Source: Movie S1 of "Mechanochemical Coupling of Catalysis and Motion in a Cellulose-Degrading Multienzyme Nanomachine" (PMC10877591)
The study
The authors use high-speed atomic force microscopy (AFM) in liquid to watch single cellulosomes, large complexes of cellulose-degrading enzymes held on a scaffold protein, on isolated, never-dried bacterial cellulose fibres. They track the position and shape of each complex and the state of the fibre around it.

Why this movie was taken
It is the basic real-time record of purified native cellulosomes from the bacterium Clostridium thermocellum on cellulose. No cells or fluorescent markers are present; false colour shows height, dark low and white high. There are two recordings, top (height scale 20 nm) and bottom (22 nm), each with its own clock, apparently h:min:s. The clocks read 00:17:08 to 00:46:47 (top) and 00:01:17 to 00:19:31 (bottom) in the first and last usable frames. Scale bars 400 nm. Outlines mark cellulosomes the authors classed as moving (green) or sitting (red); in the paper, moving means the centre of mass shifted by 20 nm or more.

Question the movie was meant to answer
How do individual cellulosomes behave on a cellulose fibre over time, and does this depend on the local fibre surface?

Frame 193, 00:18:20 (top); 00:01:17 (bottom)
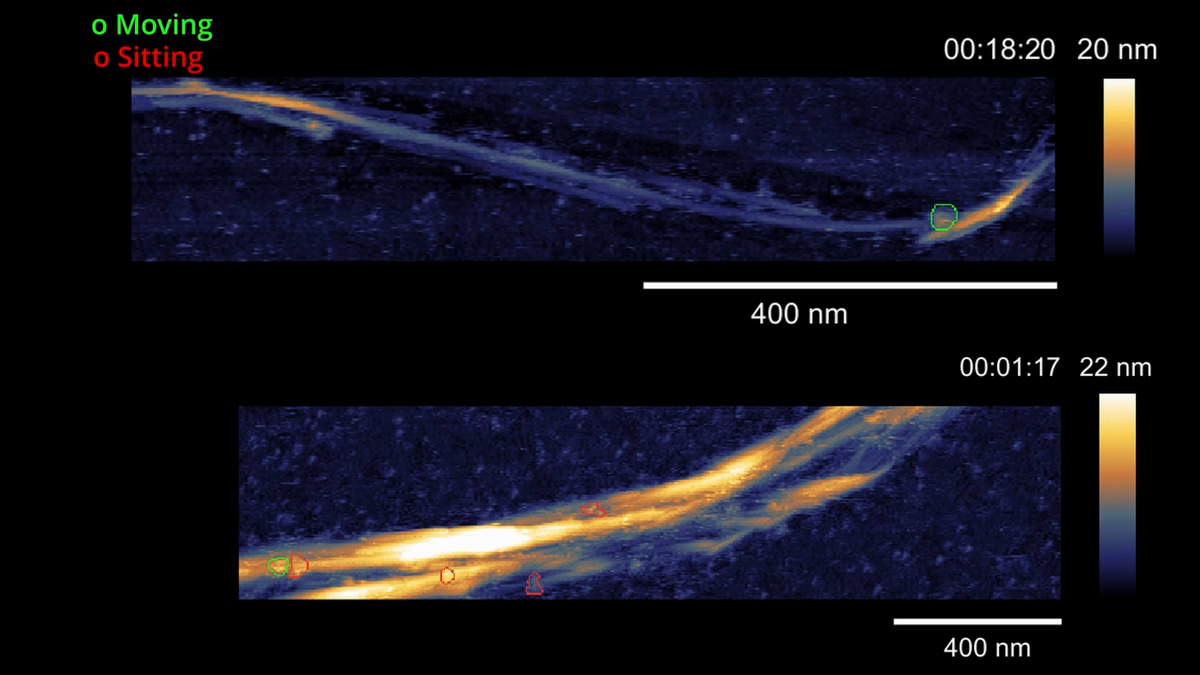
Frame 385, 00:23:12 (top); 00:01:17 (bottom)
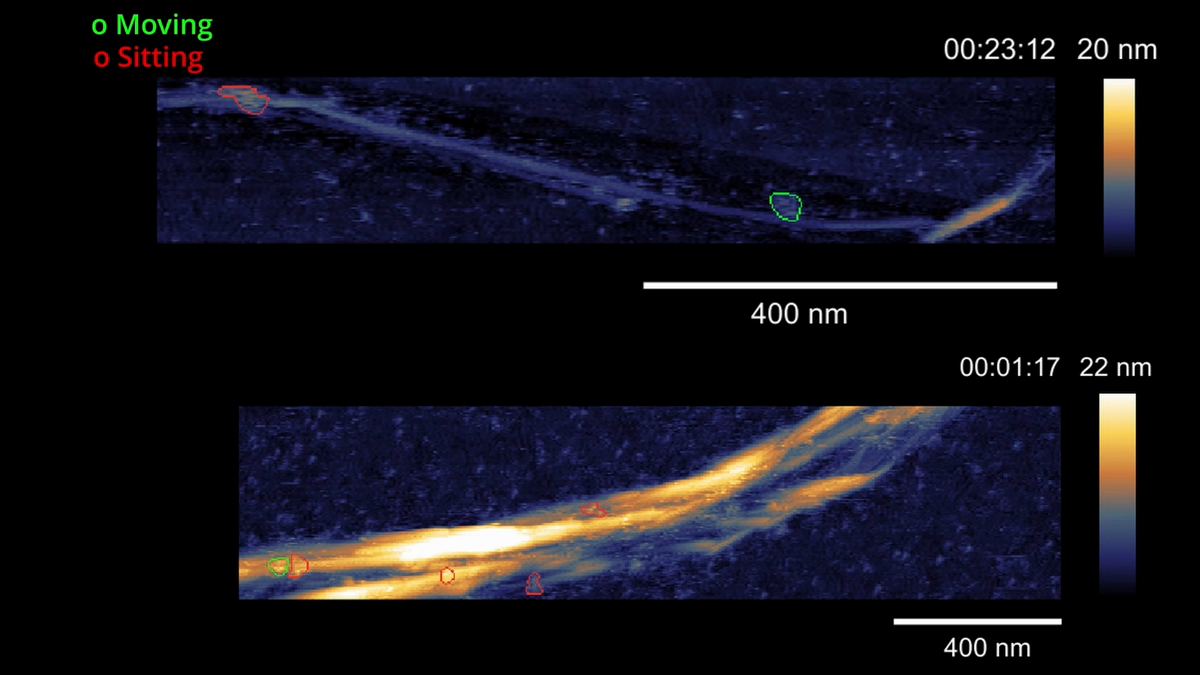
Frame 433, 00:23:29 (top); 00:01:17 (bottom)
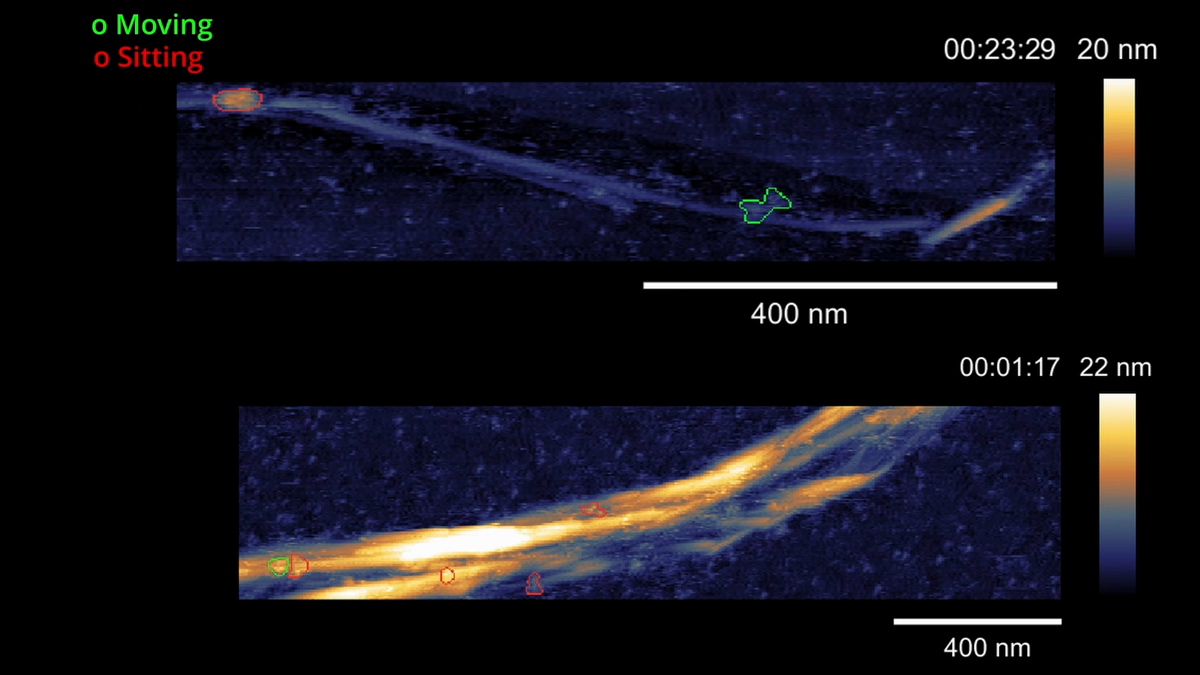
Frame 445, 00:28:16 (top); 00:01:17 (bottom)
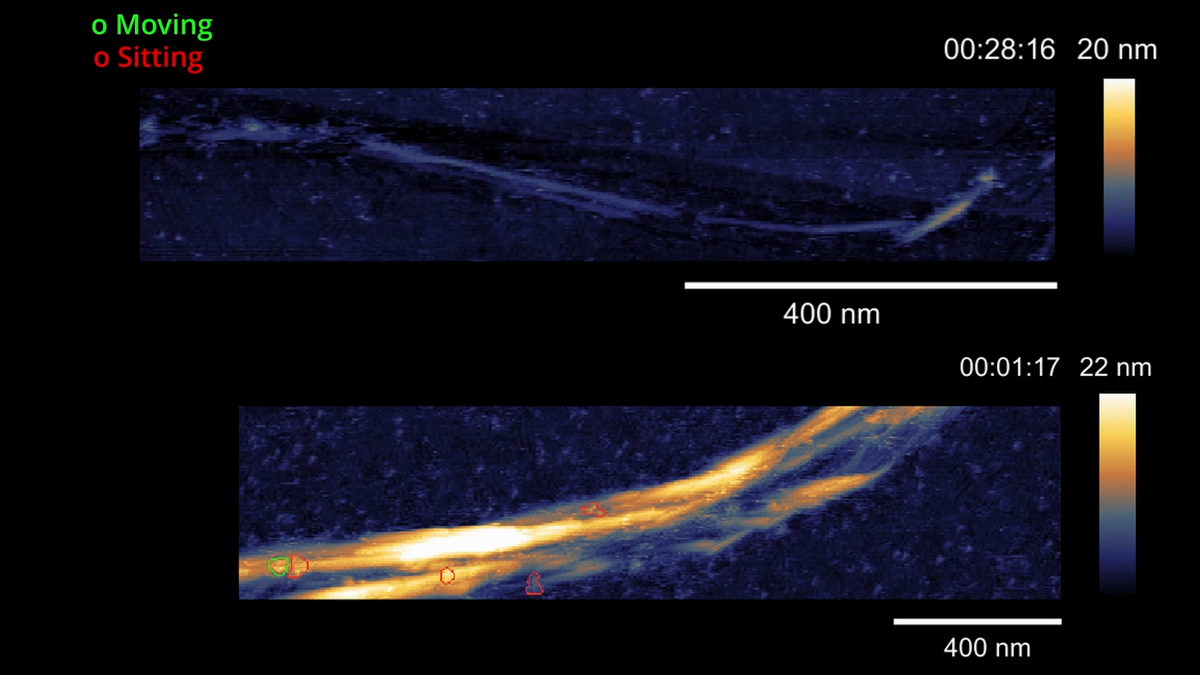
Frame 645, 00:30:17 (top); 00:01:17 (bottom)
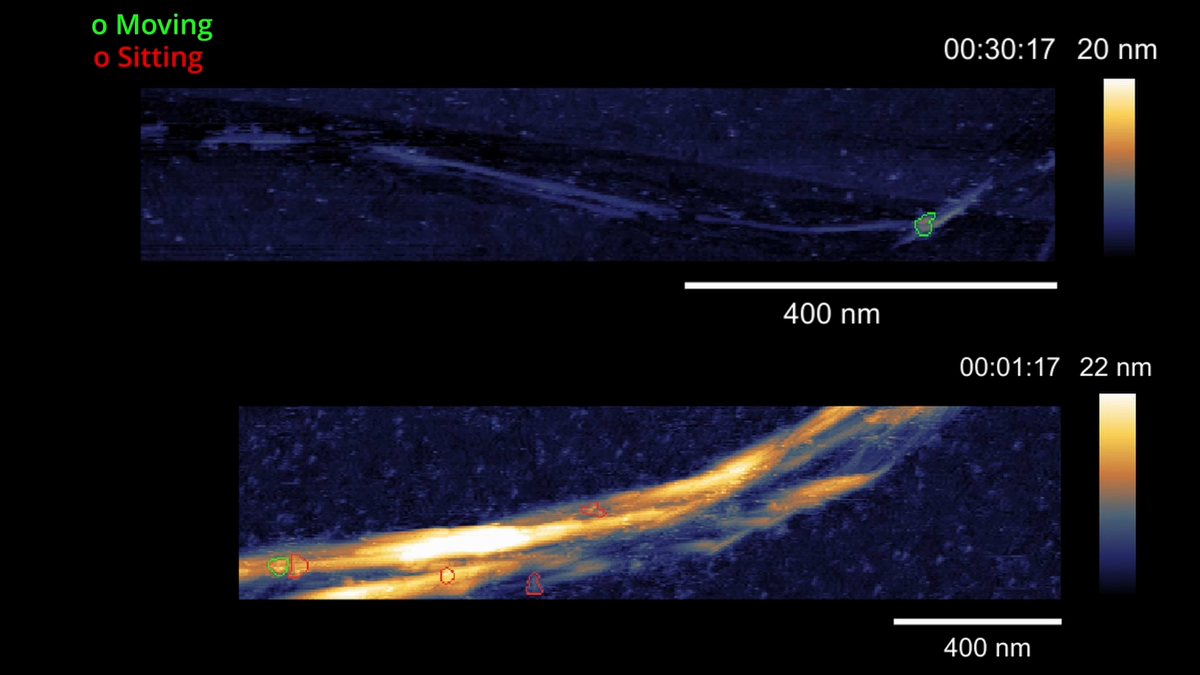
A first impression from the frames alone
Moving cellulosomes share one direction per fibre, suggesting polarity. Seen in frames: on the upper fibre, six tracked displacements all run toward the segment that later fragments: 17:19-18:03, 17:58-18:42, 23:12-23:29, 28:37-29:13, 29:41-30:17 and 46:15-46:27. The junction with the tall segment stays nearly fixed while the earlier ones shift. On the lower fibre, the four displacements whose direction I can read all run the other way, toward the outer end: 04:32-06:17, 14:19-14:47, 14:53-15:49 and 18:49-18:56. On the side bundle, the outward-facing tip instead held a sitting complex around 05:14. Established: chains in cellulose I are parallel, and exoglucanases prefer the reducing or the non-reducing chain end. Cellulosomes carry both types, with Cel48S (reducing end) abundant. Inference: net travel could follow chain polarity through a dominant exoglucanase, with fibre orientation setting the direction. The notes judged each movement alone and left diffusion, cutting and tip pushing equal. Unbiased diffusion would rarely give such agreement. A consistent tip drag along the fast-scan axis, residual drift or the few available strand ends could also cause it, and the sample is small.

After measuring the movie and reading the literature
Moving cellulosomes share one direction per fibre
On each of three cellulose fibres where several movements could be read, the outlined or clearly traced enzyme complexes moved the same way along the fibre (10 of 10, 5 of 5 and 3 of 3), as expected if the direction of the cellulose chains sets it, although which way the chains point was not measured.

The cause was not tested: no chain ends were labelled, no scan direction was reversed, and the full set of signed tracks was unavailable. What follows supports the directional pattern, and only weakly its explanation.

Cellulosomes are assemblies of enzymes that can travel along a cellulose fibril while digesting it. The first reader noticed that those travelling on one fibre seemed to share a direction. The pattern is real. From the green outlines, with fibre drift measured, 10 of 10 tracks on the upper fibre go left, eight of them by 20 nm or more, and 5 of 5 on the lower fibre go right, by 53 to 164 nm. The reader had counted six and four. Several tracks are weak: two of about 10 nm, one clipped, one poorly registered, and one lower track that is a single jump. The lower fibre alone is not significant (p = 0.06).

Drift is too small to produce this. Tip drag is unlikely, because the recordings run opposite ways, motion follows the fibre slope, and complexes lacking Cel48S do not travel. Yet sitting complexes show a same-sign bias of about 5 nm, so a minor contribution remains possible. One group of red outlines on the lower fibre might be a leftward mover, but its identity cannot be followed.

The pattern repeats in Movie S2a. A kymograph of raw heights, made without outlines, shows 3 of 3 clear movers on one fibre running left; some faint spots there could be joined the other way. The other movies cannot test agreement within a fibre.

The source paper reports that individual cellulosomes slide unidirectionally, attributes this to Cel48S with burnt-bridge behaviour, and draws chain direction in Fig. 4. It plots distance and speed without sign. In the text and supplement I read, directions of different molecules are not compared. I did not view the supplementary figure pages.

That fibril orientation sets direction is also in print. The same group concluded it in 2021, but with different fibrils of one fibre degraded in opposite directions. Shared direction among Cel7A molecules is known from high-speed AFM. What is left as new is the count for whole cellulosomes, 18 of 18 traced movers on three fibres. It is not a rule that a fibre has one polarity: the movers may have used the same or neighbouring parallel strands, or the only open ends. Signed displacements for all 512 complexes, sorted by strand, would settle it.

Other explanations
1. Strand-end or burnt-bridge geometry (about 20%, may act together with polarity). FOR: the paper invokes burnt bridges, and the lower side bundle is consumed from its inner end outward. AGAINST: upper movers also start in mid-stretch at several places and times.
2. Tip drag along the fast axis (about 10%). FOR: both fibres lie nearly horizontal, sitting complexes show a slight same-sign bias, and scan direction per recording is not given. AGAINST: opposite direction in the two recordings, neighbours shift by far less than movers, no travel without Cel48S.
3. Residual drift (about 2%). AGAINST: about 2-7 nm in most tracks versus displacements up to 164 nm.
4. Chance, or hand-linking of different molecules (about 8%). FOR: masks and identities were assigned by hand, several lower steps are 65-75 nm between frames, and the lower fibre alone gives p = 0.06. AGAINST: three gradual leftward tracks appear in raw S2a heights without any outline.

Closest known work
Nearest: PMC8576811 (opened, passages; same group, 2021). Same: each bacterial cellulose fibril is degraded in one direction, and fibril orientation is said to set it. Differs: fungal cellulases and dispersed cellulosome enzymes, fibril removal rather than tracks of single complexes, and different fibrils of one fibre run in OPPOSITE directions. Left as new: the count of same-direction travel for whole cellulosomes, 18 of 18 traced movers on three fibres.
PMC9442579 (opened, passages): unidirectional enzyme clusters; it recounts high-speed AFM by Igarashi and colleagues with several Cel7A molecules moving in the same direction. Differs: no cellulosomes.
PMC8390518 (opened, passages): single TrCel7A tracks; the passages returned do not compare directions between molecules.
PMC6145945 (abstract only): unidirectional chitinase on chitin.

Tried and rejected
Residual drift: too small; a 9 px test shift was recovered exactly. Red sitting outlines as a drag control: small same-sign bias, so drag is not fully excluded. Search for reversed movers: one ambiguous candidate in the main movie, faint spots in S2a. Movie S4 as a within-fibre test: one mover per panel. S2c,e,f: no clear second mover by eye, and my crop cut off f. Searches for a published count of cellulosome directions per fibre found none; many relevant papers are outside the open collection.

